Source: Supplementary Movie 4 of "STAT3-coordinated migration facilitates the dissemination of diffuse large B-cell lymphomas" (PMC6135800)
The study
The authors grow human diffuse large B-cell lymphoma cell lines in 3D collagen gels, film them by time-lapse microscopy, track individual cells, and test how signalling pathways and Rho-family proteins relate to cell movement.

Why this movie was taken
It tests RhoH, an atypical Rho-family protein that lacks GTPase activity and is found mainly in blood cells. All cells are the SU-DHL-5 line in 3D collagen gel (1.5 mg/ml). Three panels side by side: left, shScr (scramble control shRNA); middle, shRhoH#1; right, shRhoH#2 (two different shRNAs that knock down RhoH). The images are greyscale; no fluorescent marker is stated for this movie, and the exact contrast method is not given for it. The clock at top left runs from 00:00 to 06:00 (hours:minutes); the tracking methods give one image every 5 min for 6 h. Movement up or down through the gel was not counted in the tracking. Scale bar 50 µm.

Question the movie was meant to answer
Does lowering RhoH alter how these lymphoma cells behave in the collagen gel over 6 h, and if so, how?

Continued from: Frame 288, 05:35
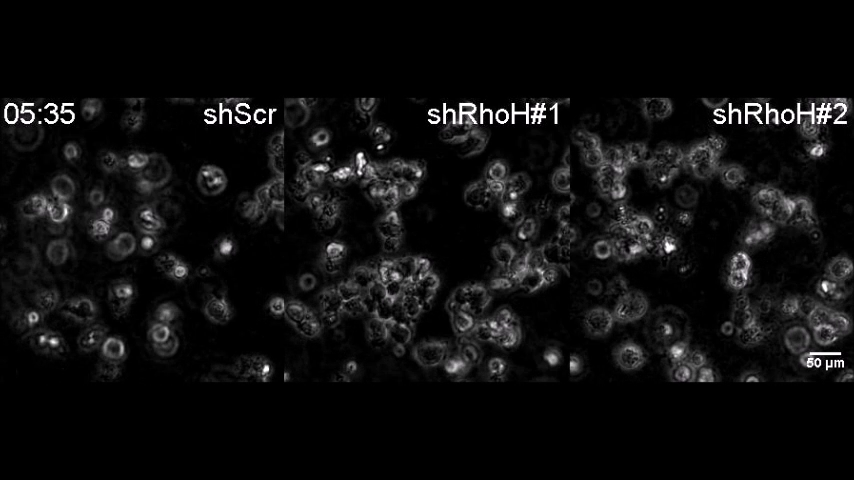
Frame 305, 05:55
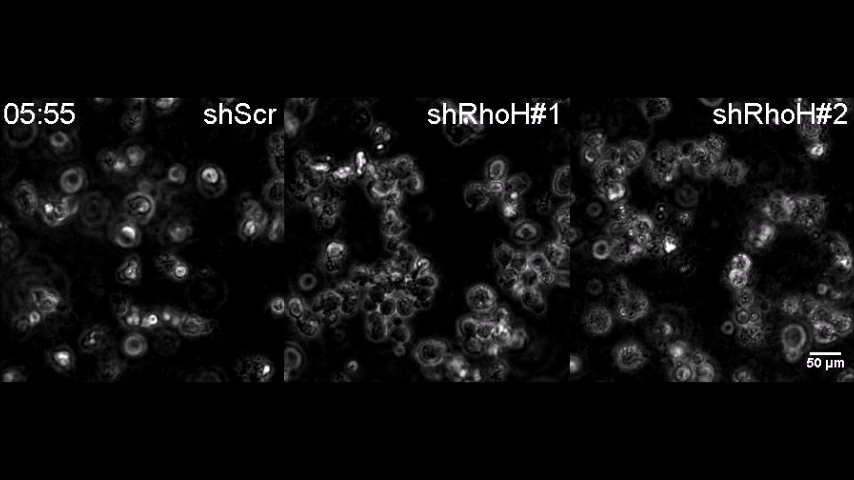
Control cells are still converting contact and stretch into separation. In the middle, several cells press together by 05:45; by 05:50 a bright round cell and a ruffled one are joined by a thin curved neck, and by 05:55 they are apart. Division is possible, but two crawling cells parting fits the earlier crowding better. The tethered lower-left cell draws into one long form by 05:50, then gathers back at its anchored end. The fixed granular cell is unchanged.

With shRhoH#1, the right and lower aggregates disconnect by 05:50. A round cell between them ends against the lower one, while the central cluster's lower edge loosens into rounded cells that stay attached. With shRhoH#2, the upper left cluster reaches the cluster below it by 05:40, and a bright cell sits in the link by 05:50: RhoH-depleted cells can still advance, but as part of a chain. The column holds, and the round cell left between clusters is again beside the upper chain.

Near six hours, RhoH-depleted cells still deform and swap partners but seldom disperse, suggesting RhoH supports productive migration. Cohesion and initial crowding remain unresolved.

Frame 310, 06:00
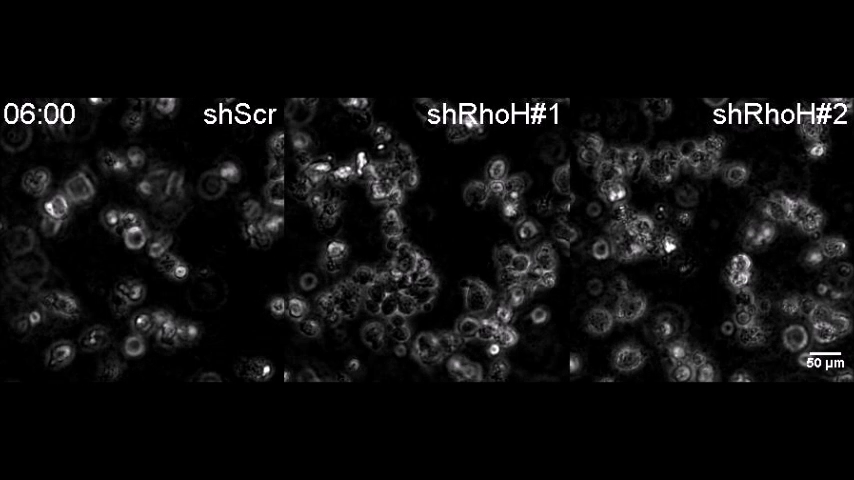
Control cells are still trading places in the final five minutes. The bright round cell and its ruffled neighbour, separate at 05:55, are in a three-cell group with a smaller bright cell, though identities are uncertain over such large shifts. The lobed cell below has probably crawled more than a cell width, and another cell now touches the fixed granular one, which has not moved in six hours and is probably dead or trapped.

With shRhoH#1, the right aggregate has rebuilt its bridge to the lower one, so their separation was brief. The round cell beside the lower aggregate becomes lobed, while the central cluster repacks without scattering. With shRhoH#2, the column and the new link between the left-hand clusters both hold.

Both knockdowns therefore still allow shape change, though less per interval with shRhoH#2, and show little dispersal. This suggests that RhoH promotes productive migration, perhaps by sustaining polarity or limiting cohesion. The movie cannot separate these or exclude initial crowding; single-cell tracking would be needed to measure speed and displacement.

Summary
SU-DHL-5 lymphoma cells probably move through collagen by amoeboid crawling, in which a front advances, myosin contracts the body and the rear lets go. Control cells show steps that fit this. One stretched away from its group, trailed a tail, then compacted (01:25–02:00), and one round cell probably crossed about three cell widths (05:15–05:35). Another, held at one fixed point from at least 01:30, repeatedly stretched and recoiled, as if its rear could not release. Control cells repeatedly met and parted within minutes, so contact alone did not hold them.

RhoH-depleted cells were clustered from 00:00 and still changed shape. With shRhoH#1, the central cluster pushed out and withdrew arms (00:55, 01:25, 01:55), and the right and lower aggregates bridged and separated several times between 03:20 and 06:00. One club-shaped cell, tethered since 02:25, probably crossed to another group only at 05:05. With shRhoH#2, a column kept its upper cells in place for six hours while its foot lengthened, shortened and rearranged, and two clusters became linked by 05:40. A few single cells wandered in both knockdowns, but travel was mostly local.

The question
Partly. Lowering RhoH appears to reduce net displacement and dispersal without abolishing shape change, so RhoH probably promotes productive migration in these cells. Corrected for chance, the overlap of cell-covered area with itself one hour later is about 0.28 in control, 0.59 with shRhoH#1 and 0.72 with shRhoH#2 (1 would be unchanged). Two independent shRNAs agreeing makes an off-target effect less likely. In prostate cancer cells, RhoH depletion also lowers speed and persistence (PMC5840776), whereas in blood progenitors RhoH restrains migration (PMC2565660), so the direction depends on cell type.

The movie shows one field per condition and contains no tracked speeds, RhoH levels or rescue. Cells covered nearly twice as much of the knockdown fields at the start, and vertical movement is hidden. It cannot tell whether weaker propulsion, poorer polarity, stronger cohesion or initial crowding limits dispersal.

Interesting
1. Both knockdowns form lasting clusters, present from 00:00, whereas SU-DHL-5 cells in two other films of this study lie mostly singly or in small groups. Lower RhoH might increase cell–cell adhesion: its loss activates the integrin LFA-1 in leukocytes, and restoring it in leukaemia cells reduced their adhesion to one another (PMC2565660). I am fairly sure of the clustering, unsure of its cause. Seeding verified single cells at matched density, blocking LFA-1 or ICAM-1, and re-expressing RhoH would test this.

2. With shRhoH#1, cells and aggregates repeatedly extend and retract. They might extend fronts but fail to sustain polarity, or be tethered by neighbours or by collagen fibres they have aligned. The cycles are clear, the mechanism speculative. Imaging F-actin, myosin and collagen together, with RhoA and Rac activity sensors, could separate these.

3. With shRhoH#2, three round cells lying alone or in loose pairs, outside the large clusters, shifted by less than a cell width in six hours, and one stretched and rounded up in place. Crowding may therefore not be the whole explanation. I am moderately sure of the positions, but some control cells were also fixed, and viability is unknown. Tracking only live-stained cells without neighbours in each condition would test it.

